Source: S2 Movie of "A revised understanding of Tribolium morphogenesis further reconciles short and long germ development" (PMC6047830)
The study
The author uses live imaging, cell tracking and labelling of cell patches to follow the tissue traditionally called presumptive amnion, an epithelium on the dorsal side of the germband (the elongating embryo), which lies under the serosa, an outer extraembryonic layer.

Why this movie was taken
Over 200 nuclei of this epithelium, in the central germband where it lies closest to the egg surface, were tracked by hand from closure of the serosa window until after the thoracic segments form. The embryo transiently expresses H2B-venus (green, all nuclei). Single panel, confocal maximum intensity projection of one egg hemisphere; anterior left, ventral side of the egg at the bottom. Dots were added afterwards: magenta, yellow and cyan group nuclei by their later position. A dot that disappears means its label was stopped, not that the nucleus died. The printed clock runs from 00hr 00min to 11hr 10min, about 5 min per frame over 135 frames. No scale bar is visible in the frames supplied.

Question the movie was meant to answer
Where do the nuclei of this epithelium go as the germband extends, and does their spacing change?

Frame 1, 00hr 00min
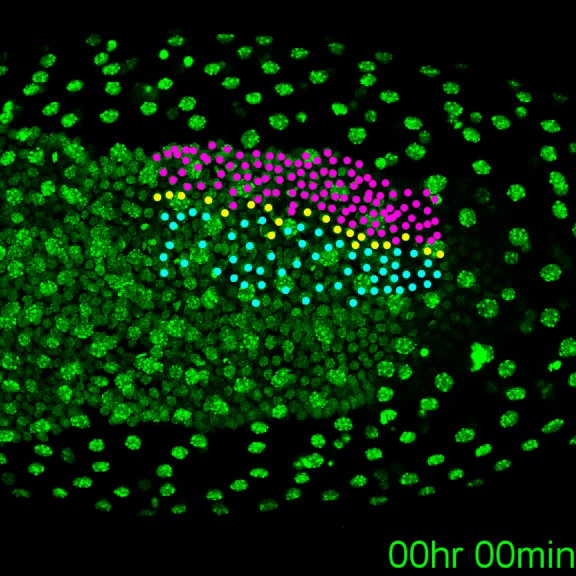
The Tribolium germband at this stage is thought of as a flattened epithelial pouch inside the egg: a dorsal epithelium, traditionally called presumptive amnion, continues around the margins into the thicker layer that forms embryonic ectoderm. The serosa encloses it all. H2B-venus labels chromatin in all these tissues, so the large, speckled, widely spaced nuclei, probably polyploid as is known for serosa, stand out from the small, crowded germband nuclei beneath them.

As the germband extends, it narrows and lengthens, in Tribolium largely through cell rearrangement, with division also contributing. The tracking asks whether this dorsal epithelium stays in place and thins into amnion, or whether some of its cells move around the margin and join the embryo proper. Nuclear spacing serves as a proxy for cell spreading.

The serosa window has just closed, and the germband is still broad and compact. The tracked nuclei already differ in spacing: the magenta group is packed up to one lateral margin, the cyan group is sparser toward the midline, and a thin yellow row lies between. Cells near the midline may already be flatter, although curvature at the margin and incomplete labelling could exaggerate the difference. The groups were assigned by later position, so they do not show that cells differ in fate now.

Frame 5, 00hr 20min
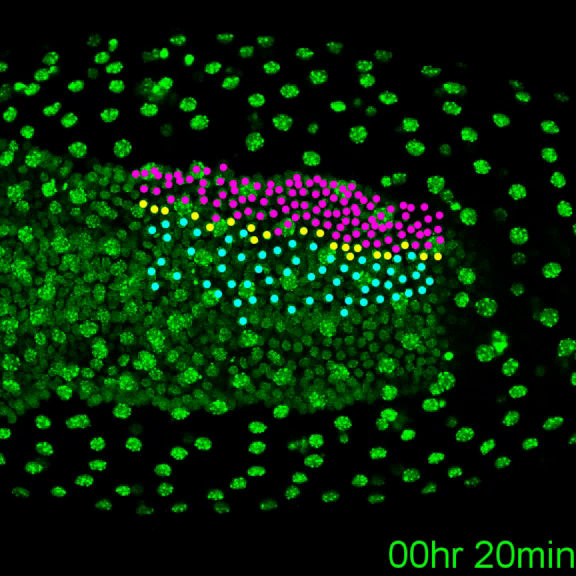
The germband is starting to narrow and lengthen beneath a serosa that barely moves. After a slight widening at 5 min, both lateral margins move inward, mostly by 15 min, and serosal nuclei that overlay the anterior flank now lie outside it. This shows tissue moving inside the egg, not the egg rolling. The pause and surge could reflect pulsed contraction, but one cycle cannot establish that.

The dorsal epithelium deforms unevenly. The magenta nuclei are drawn into a narrower, somewhat longer strip, with the anterior end advancing while the posterior end stays put. The yellow row shifts about half as far as the margin does, and the cyan nuclei shift a little less again, keeping their spacing. The nuclei largely keep their neighbours, so this is sheet-like deformation. Narrowing of the lateral strip probably combines cell convergence with tilting of the sheet as it curves over the margin, which projection would exaggerate. No tracked nucleus clearly passes around the margin yet.

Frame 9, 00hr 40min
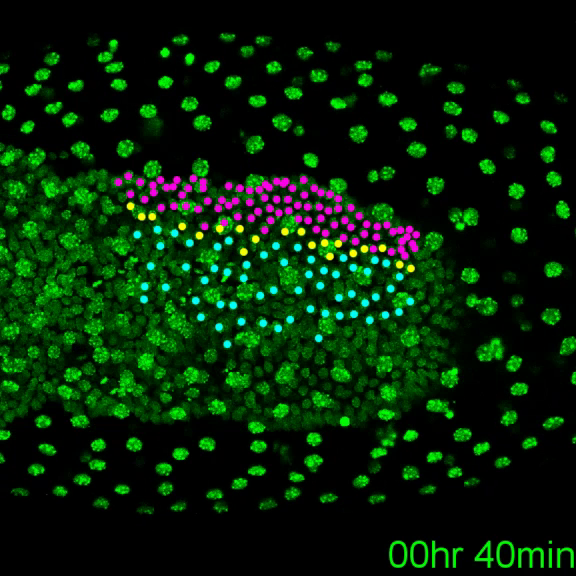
The germband widens, then draws in again, a second cycle that strengthens the case for pulsed deformation. Both margins bulge outward until 30 min, then retract by 40 min beneath a nearly stationary serosa. The opposite margin still lies farther out than at 20 min, so the earlier narrowing was partly reversible and not yet steady convergence.

The dorsal epithelium does not simply rebound. Its cyan field widens by about a quarter, mostly during the widening, and stays wide as the margins retract, so cells near the midline are probably flattening or being stretched by their neighbours. Meanwhile the posterior magenta nuclei crowd together as that flank swings inward and anteriorly, although tilting at the curved margin would exaggerate this. The whole tracked sheet slips slightly anteriorly, largely keeping neighbour order.

Roughly a fifth of the magenta labels end, mostly after 30 min and while the rim is crowded. This is the first hint that outer cells turn around the margin, though crowded dots also hide one another.

Short, bright chromatin bars among the germband nuclei from about 30 min are probably mitoses, whose contribution to the widening is unclear.

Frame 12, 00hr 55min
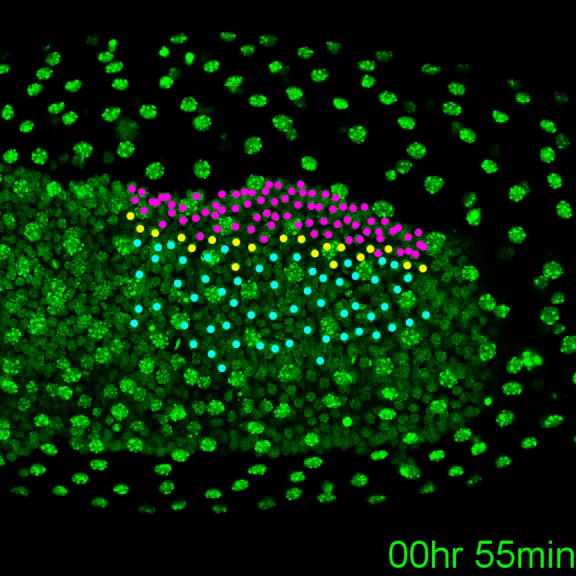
The germband goes through a third swing, and the dorsal epithelium comes out of it more stretched. The tracked flank draws inward first, by 45 min. The opposite margin then bulges strongly outward, mostly between 50 and 55 min, while the flank partly rebounds and the posterior end pushes toward the posterior pole. The serosa hardly moves, so the embryo is both widening and shifting sideways beneath it.

Displacement is graded across the epithelium: the magenta nuclei shift little overall, while the ventral cyan nuclei move about two-thirds as far as the opposite margin. The cyan field gains about 15% in width and 7% in length without losing its neighbour order. This points to midline cells gaining apparent area, probably by flattening under tension, rather than simply converging and extending, although a change in sheet tilt could contribute.

About a tenth of the magenta labels end, so the easing of posterior crowding is partly loss and partly reversal, whereas the anterior magenta nuclei are packed more tightly. In companion tracking of a line of nuclei in this same embryo (S3 movie), the outermost nuclei bunch at the rim now, as expected if they are entering a bend.

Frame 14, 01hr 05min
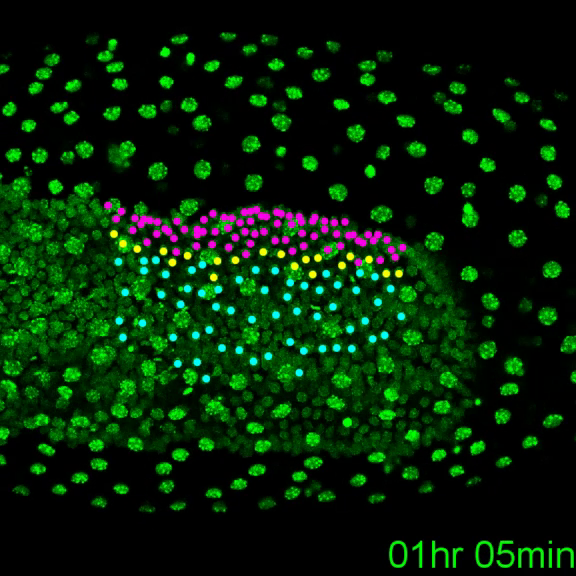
The germband now draws its tracked flank inward and recoils toward the anterior, mostly reversing the posterior push of the last swing. The flank retracts faster after 01:00, uncovering stationary serosal nuclei that had overlain it, while the opposite margin barely moves. This one-sided movement does not fit symmetric narrowing and could combine contraction with a roll of the germband about its long axis.

The whole dorsal epithelium slips anteriorly, but the outermost magenta nuclei travel inward about twice as far as the cyan nuclei near the midline. The magenta strip is therefore compressed across its width, and its outer nuclei line up along the rim, so part of the crowding would be tilt seen in projection. Nearly all labels persist. Passage is not visible in this movie, where labels are dropped at the edge, but companion tracking of a line of nuclei in this same embryo (S3 movie) shows it: by 01:05 the two outermost nuclei lie inside the rim and their former inner neighbours have taken it. Cells are therefore starting to turn under the margin.

The cyan field shrinks only slightly and keeps its neighbour order, so most of its earlier spreading persists. A few bar-shaped chromatin figures suggest continuing mitosis, though their tissue layer is unresolved.

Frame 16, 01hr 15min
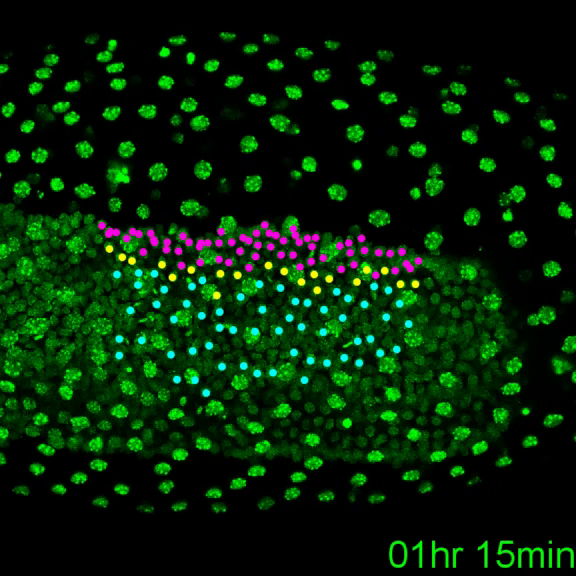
The germband lengthens posteriorly while its tracked flank keeps moving inward. Both movements proceed steadily through 01:10 beneath a nearly stationary serosa. The opposite margin moves slightly outward, so the tissue again shifts sideways, probably partly by rolling. The posterior rim advances farther than the hindmost tracked nuclei, so untracked posterior tissue must be stretching or being fed by cells from elsewhere.

Within the dorsal epithelium, the magenta and yellow rows lengthen slightly, whereas the cyan field moves across with its width largely preserved. This fits sheet transport plus modest axial stretch better than renewed midline spreading.

About a sixth of the magenta labels end as their crowded rim row thins and overlying serosal nuclei are uncovered. A stopped label alone cannot prove passage, because overlap may have ended tracking. However, in companion tracking of this same embryo (S3 movie) the two outermost nuclei of a tracked line lie farther inside the rim than ten minutes ago, so label loss here fits cells turning under. Bar-like chromatin figures among the germband nuclei suggest continuing mitosis.

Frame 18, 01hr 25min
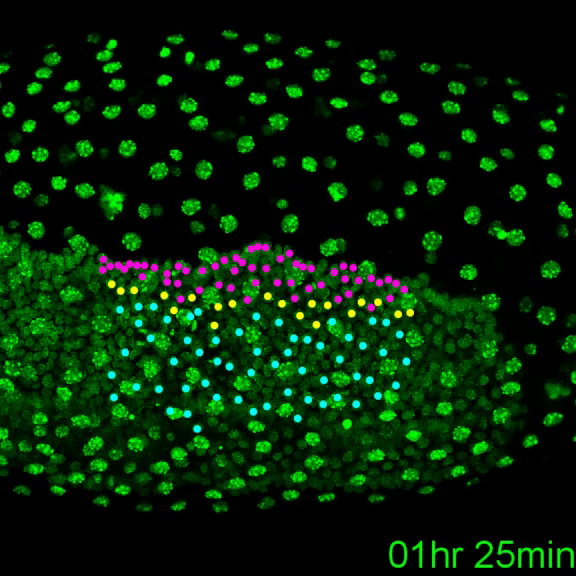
The germband shifts sideways toward the ventral side of the egg almost as a unit, speeding up after 01:20, with little net narrowing. Both margins and the cyan nuclei move by similar amounts beneath a nearly stationary serosa, so the retreat of the tracked flank here mainly reflects rolling or sliding of the whole embryo rather than convergence. This strengthens the roll reading of the previous one-sided movements. A brief posterior push at 01:20 largely reverses by 01:25, so it adds no lasting extension.

The cyan field keeps its length, width and neighbour order, so midline spreading pauses. The magenta edge deforms more locally: its anterior nuclei line up nearly single file on the rim, while its central part lags, leaving a bulge capped by a tight row. About an eighth of the labels end. Cells probably are reaching the bend at the margin, perhaps unevenly along it. The roll alone could tilt rim nuclei into profile, and this movie does not show them on the other face.

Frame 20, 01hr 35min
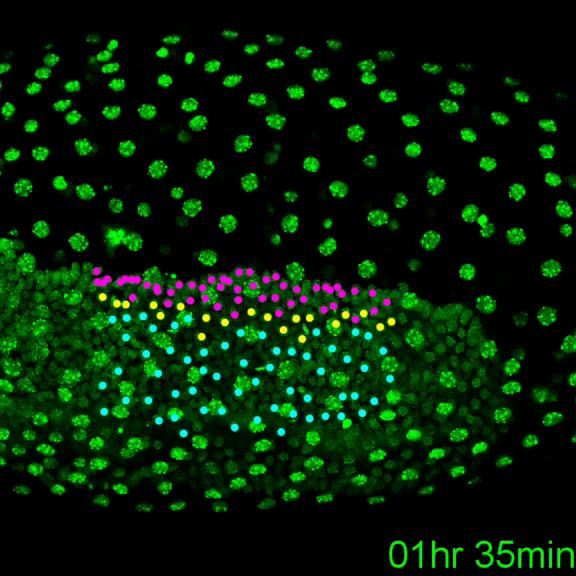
The germband recoils toward the anterior while continuing sideways toward the ventral side of the egg. The anterior slip happens mainly by 01:30 and is about twice as large at the posterior end of the tracked field as at its anterior end, so the epithelium shortens slightly rather than extending. The serosa stays nearly still, but a bright chromatin mass just outside the flank, probably in the yolk, moves the same way and farther. Yolk flow may therefore accompany the roll or slide.

The magenta bulge flattens, mostly after 01:30, as its lagging central nuclei catch up. They move farther inward than the adjacent yellow and cyan nuclei, so the strip narrows locally; at its anterior end it does not. Fewer labels remain on the rim, consistent with cells turning around the margin, though none is seen on the other face. Cyan nuclei largely keep their spacing and neighbours across the width. Bar-shaped chromatin figures between them suggest mitosis, in an unresolved layer.

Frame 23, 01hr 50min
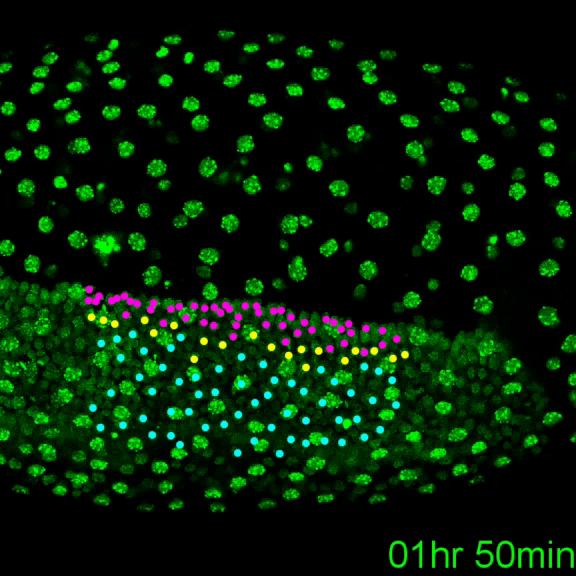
The germband now clearly elongates, with its posterior rim pushing steadily toward the posterior pole and passing beneath serosal nuclei that hardly move. The tracked dorsal epithelium lengthens by less than a tenth: its anterior end slips forward mainly by 01:40, while its posterior end advances throughout. The rim travels several times farther than the hindmost tracked nuclei, so most of the gain lies in untracked posterior tissue, probably through rearrangement or cells arriving from elsewhere.

The tracked flank also keeps moving toward the ventral side of the egg, its anterior part joining after 01:40. In the central region the outer magenta nuclei move farther than the inner magenta and yellow ones, so the strip narrows and its former bulge becomes a nearly straight rim. The cyan field narrows slightly as it lengthens and largely keeps its neighbours. This fits modest convergent extension superimposed on rolling, although tilt at the margin would exaggerate the narrowing. Essentially all the magenta labels persist, so loss at the margin pauses while the flank straightens. Ventral shift of the embryo therefore does not by itself remove labels.

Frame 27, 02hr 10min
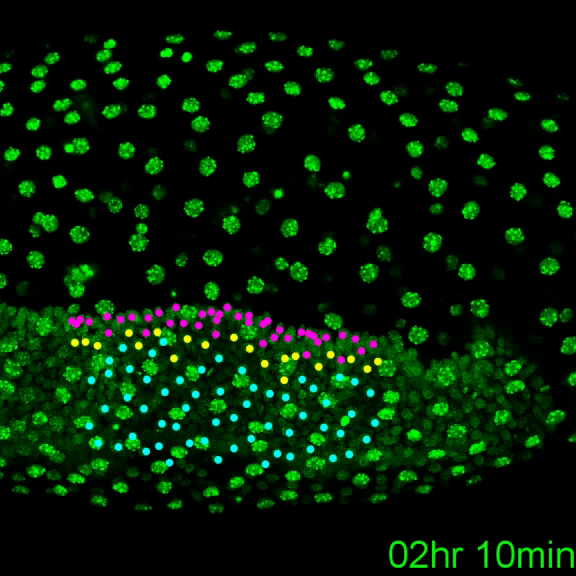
The germband recoils toward the anterior after a small posterior shift at 01:55, with the posterior part of the tracked field pulled forward mainly between 02:00 and 02:05. The posterior rim roughly holds its place, so the untracked tissue in between must stretch or be replenished, while the tracked epithelium shortens by a few percent. Behind the tracked field, the flank sinks into a deepening notch that exposes a stationary serosal nucleus, probably by local contraction or infolding of the margin.

The sideways movement is now uneven. The anterior flank continues ventrally, and the bright, probably yolk-associated mass travels with it, but the central flank hardly moves, so the rim bows outward again. The straight rim at 01:50 was therefore transient. Cyan nuclei keep their neighbours, shortening slightly along the axis and widening a little centrally, which does not fit steady convergent extension.

Loss at the margin resumes: about a fifth of the magenta labels end, most of them at 02:05, during the recoil. Anterior magenta nuclei remain nearly in single file, and others crowd behind the bulge, consistent with bending at the margin. The turned cells themselves are not visible in this movie.

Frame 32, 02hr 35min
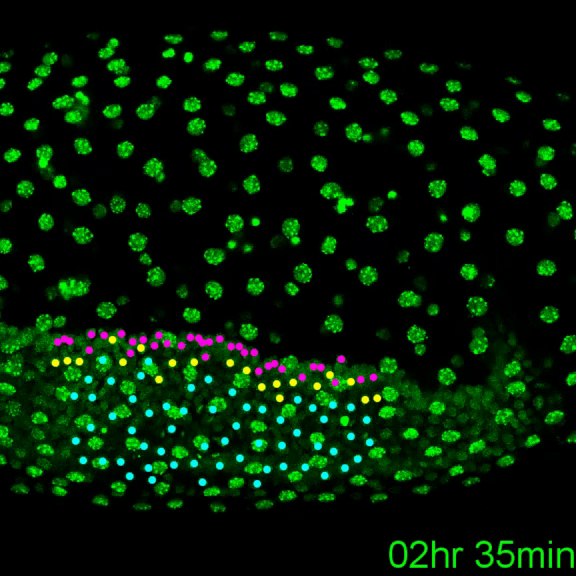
The germband resumes its sideways movement toward the ventral side of the egg, accelerating until 02:35 beneath a nearly stationary serosa. Much of this is probably rolling, since yellow and cyan nuclei travel along too, but the central magenta rim moves farther than either, so the lateral strip narrows and its bulge flattens.

Two anterior yellow nuclei lag and now lie almost at the rim, while several labels end along the posterior magenta rim. Together these favour cells being drawn progressively toward and around the margin. Tilt would bring nuclei together too, but in companion tracking of this same embryo (S3 movie) the outermost nuclei of a line now lie inside the rim, the first to turn being farthest from it, as a sheet flowing around a bend would leave them.

The tracked epithelium also lengthens by about 5%, its posterior end advancing until 02:30. The whole field then slips anteriorly but keeps this gain, unlike in the preceding recoil. Central cyan nuclei keep their spacing across the width; posterior ones draw together, partly through foreshortening near the egg's edge. The notch behind the field deepens, consistent with continued local infolding or contraction.

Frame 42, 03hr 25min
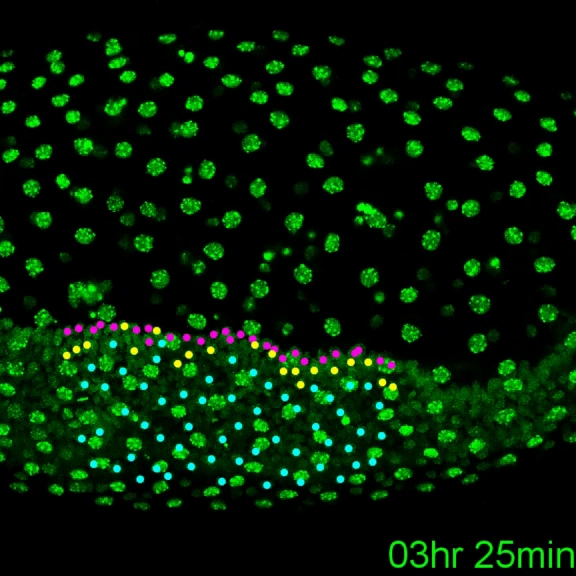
The dorsal epithelium now shifts toward the tracked margin, a strong sign that its cells flow over the edge. The flank moves outward by 02:45 and then roughly holds, while yellow and upper cyan nuclei keep approaching the central rim. By 03:25 several yellow nuclei sit on it, cyan nuclei have entered the former yellow row, and about a quarter of the magenta labels have gone. Cells are probably turning under the margin into the ectodermal layer. A return roll could also carry nuclei over the visible rim, but in companion tracking of this same embryo (S3 movie) nuclei already turned under drift farther from the rim while others arrive at it.

The cyan field widens by roughly 20%, because its most ventral nuclei barely move. This suggests midline spreading has resumed, although less foreshortening would add to it.

The tracked field shortens by 02:45, recovers by 03:00 and gains little length overall, while the germband's posterior rim advances steadily after 02:50. Elongation is therefore still concentrated behind the tracked region. In the last five minutes the whole field jumps posteriorly by about 5% of its length, another pulse. Bar-shaped chromatin figures suggest continuing mitosis.

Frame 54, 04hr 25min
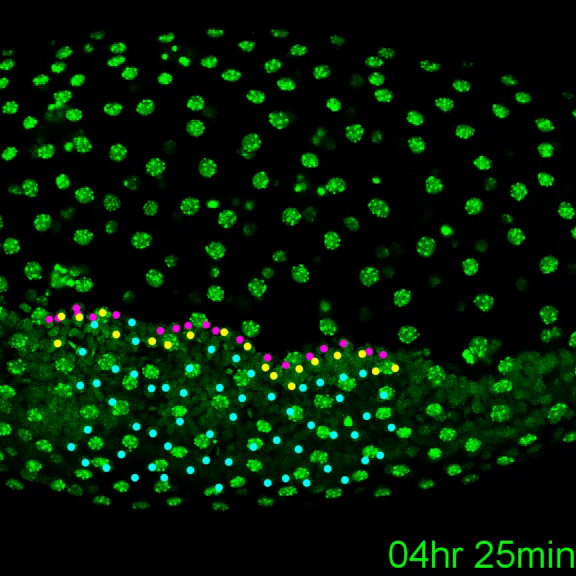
The dorsal epithelium keeps flowing toward the tracked margin while its midline cells spread. A brief pulse comes first: the posterior jump peaks at 03:30, and by 03:35 the field has shortened and the central rim bulges outward; both reverse by 03:45. By 03:55 the field has overshot its starting length by about 5%, a gain it keeps, and movement then slows. The bright cluster beside the anterior flank, probably in yolk, swings posteriorly and back in step.

About a third of the magenta labels end, and at 03:30 the first yellow label is also lost, at the anterior rim. Other yellow and even two cyan nuclei take their places there. The yellow nuclei move outward at least as far as most of the rim, so the rim is being replenished from behind. This strengthens the case for cells turning under into the ectodermal layer; they are not seen beyond the edge in this movie.

Upper cyan nuclei follow obliquely, outward and anteriorly, while the most ventral ones barely move. The cyan field therefore gains perhaps 10–15% in width and about 5% in length, which fits cell flattening or stretching rather than convergent extension. Bar-shaped chromatin figures suggest continuing mitosis, probably in the crowded layer beneath.

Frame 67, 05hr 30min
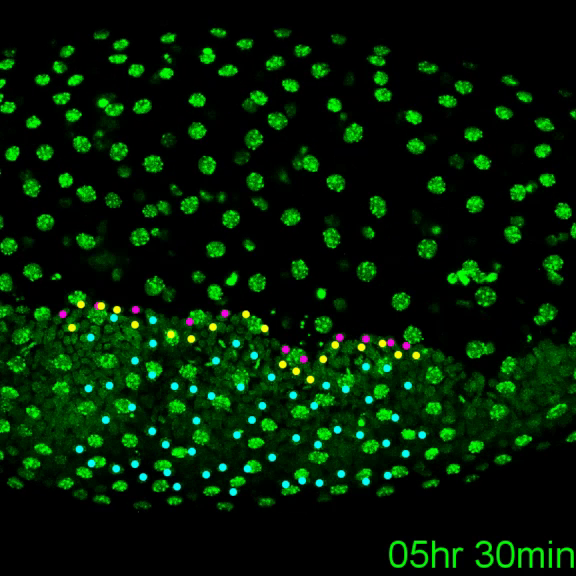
The dorsal epithelium keeps stretching along both axes while its lateral cells are lost from view at the margin one after another. The tracked field first slips posteriorly and back by 05:00. Its hind end then creeps rearward while its front holds, and between 05:20 and 05:30 the whole field surges posteriorly. The cyan field ends about 5–7% longer and roughly 5–10% wider, keeping neighbour order. Gain in both directions again favours flattening or stretching over convergent extension, although curvature could contribute.

About 40% of the magenta labels end, singly rather than together. The central bulge drops from six to two, whereas the posterior rim loses only about one. Yellow nuclei now cap much of the central rim. This staggered, uneven loss fits cells turning into the ectodermal layer at different times along the axis, and the nearly static ventral cyan nuclei argue against roll alone. The turned cells are not visible in this movie, but in companion tracking of the same embryo (S3 movie) the first to turn now lie well inside the rim.

Behind the field, the notch narrows as it shifts posteriorly. More bar-shaped chromatin figures are visible from about 04:50, suggesting increased mitosis, probably in the crowded layer.

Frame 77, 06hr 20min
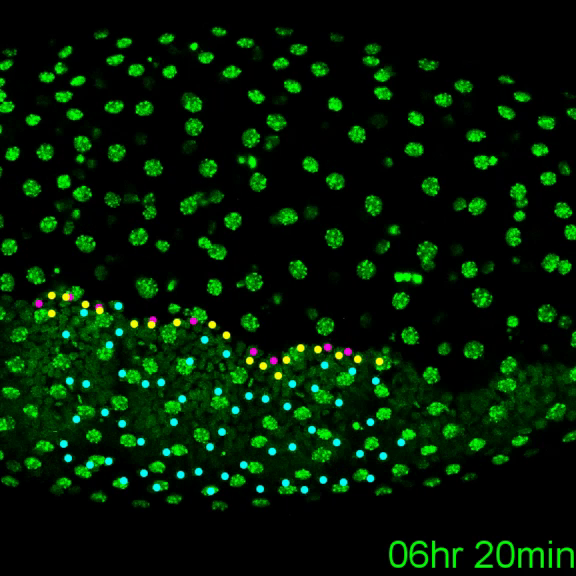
The dorsal epithelium recoils anteriorly, undoing the last posterior surge, and its lateral cells slip farther than its midline cells. Most of the recoil is over by 05:40; the field creeps back until 06:15, then jumps forward again at 06:20. A bright, probably yolk-associated cluster outside the flank swings in step, so yolk flow may accompany these pulses. Marginal nuclei travel about one and a half times as far as ventral cyan ones, so the sheet shears. The tracked field ends no longer than it began, while the cyan field is about 4% wider, so lengthwise spreading pauses.

Along the central rim, inner yellow nuclei move outward while outer yellow and magenta neighbours move inward, forming almost a single file. These opposed movements do not fit a uniform roll and favour bending at the margin. Only two magenta labels end, both at the posterior rim by 05:40, and no yellow ones, so loss from view slows.

Behind the field, the flank retracts ventrally and the notch broadens, uncovering serosal nuclei. Bar-shaped chromatin figures cluster near the posterior rim until about 05:55, then become fewer there, suggesting a local mitotic burst.

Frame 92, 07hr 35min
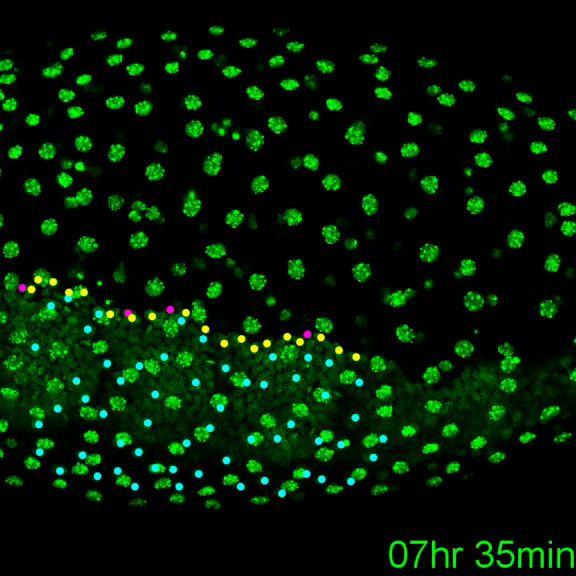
The dorsal epithelium finishes its anterior jump by 06:25, then pauses before flowing toward its lateral margin again and stretching across its width. Little moves until about 07:10, when the tissue surges outward, most abruptly at its anterior end by 07:20. Displacement is graded: upper cyan nuclei travel far, while the most ventral ones barely move crosswise. The cyan field therefore widens by roughly 10% with almost no change in length. This gradient fits lateral flow with midline cells flattening or stretching better than a uniform roll, although curvature could contribute.

Four of the nine remaining magenta labels end, all after 07:10, together with the surge; a fifth is hidden behind a yellow one. One cyan label, in an indentation of the anterior rim, is also lost at 07:15. All the yellow labels remain, now forming most of the rim, with several cyan nuclei directly behind or among them. Turning of the outer cells into the ectodermal layer has probably resumed.

The crowded layer beneath begins to divide into blocks: a cleft opens anteriorly by about 06:45 and a second by about 07:20, probably between forming segments. Behind the field, the notch narrows and shifts anteriorly. Bar-shaped chromatin figures are frequent centrally around 06:30, then become fewer after about 07:00, suggesting another local mitotic burst.

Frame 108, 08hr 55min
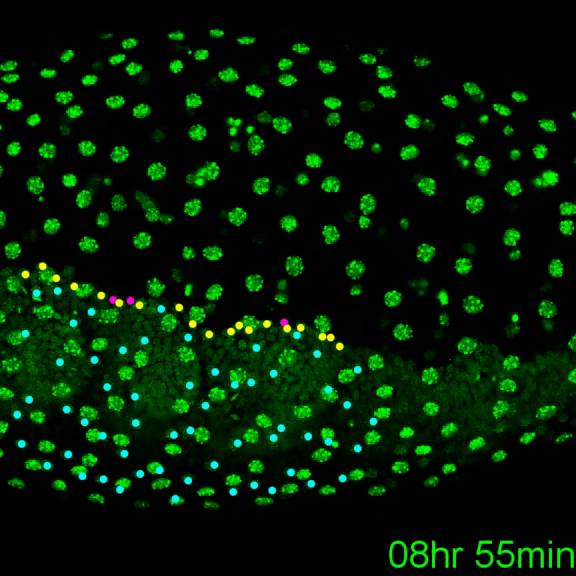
The germband's segmentation advances beneath its stretching dorsal epithelium. The crowded nuclei gather into more rounded blocks separated by deep clefts, probably the forming thoracic segments, and the rim bows outward over them, with yellow nuclei dipping at one boundary.

The epithelium keeps flowing laterally in steps, mainly at 07:50–08:00 and again after 08:40. Yellow and upper cyan nuclei move outward while the most ventral cyan ones stay or drift slightly ventrally, so the cyan field widens by roughly 10%. The sheet also slips slowly anteriorly, without clear lengthening. Midline flattening or stretching is therefore now mainly crosswise.

Two of the five remaining magenta labels end, one at the anterior rim by 07:50 and one centrally by 08:55, where a cyan nucleus takes its place on the rim. Nearly all yellow nuclei persist there, so loss is slow. Passage beyond the edge is not visible in this movie. Bar-shaped chromatin figures stay scarce until near the end of the interval, so this outward flow does not depend on a visible burst of division.

Behind the field, the flank moves outward and the notch largely fills.

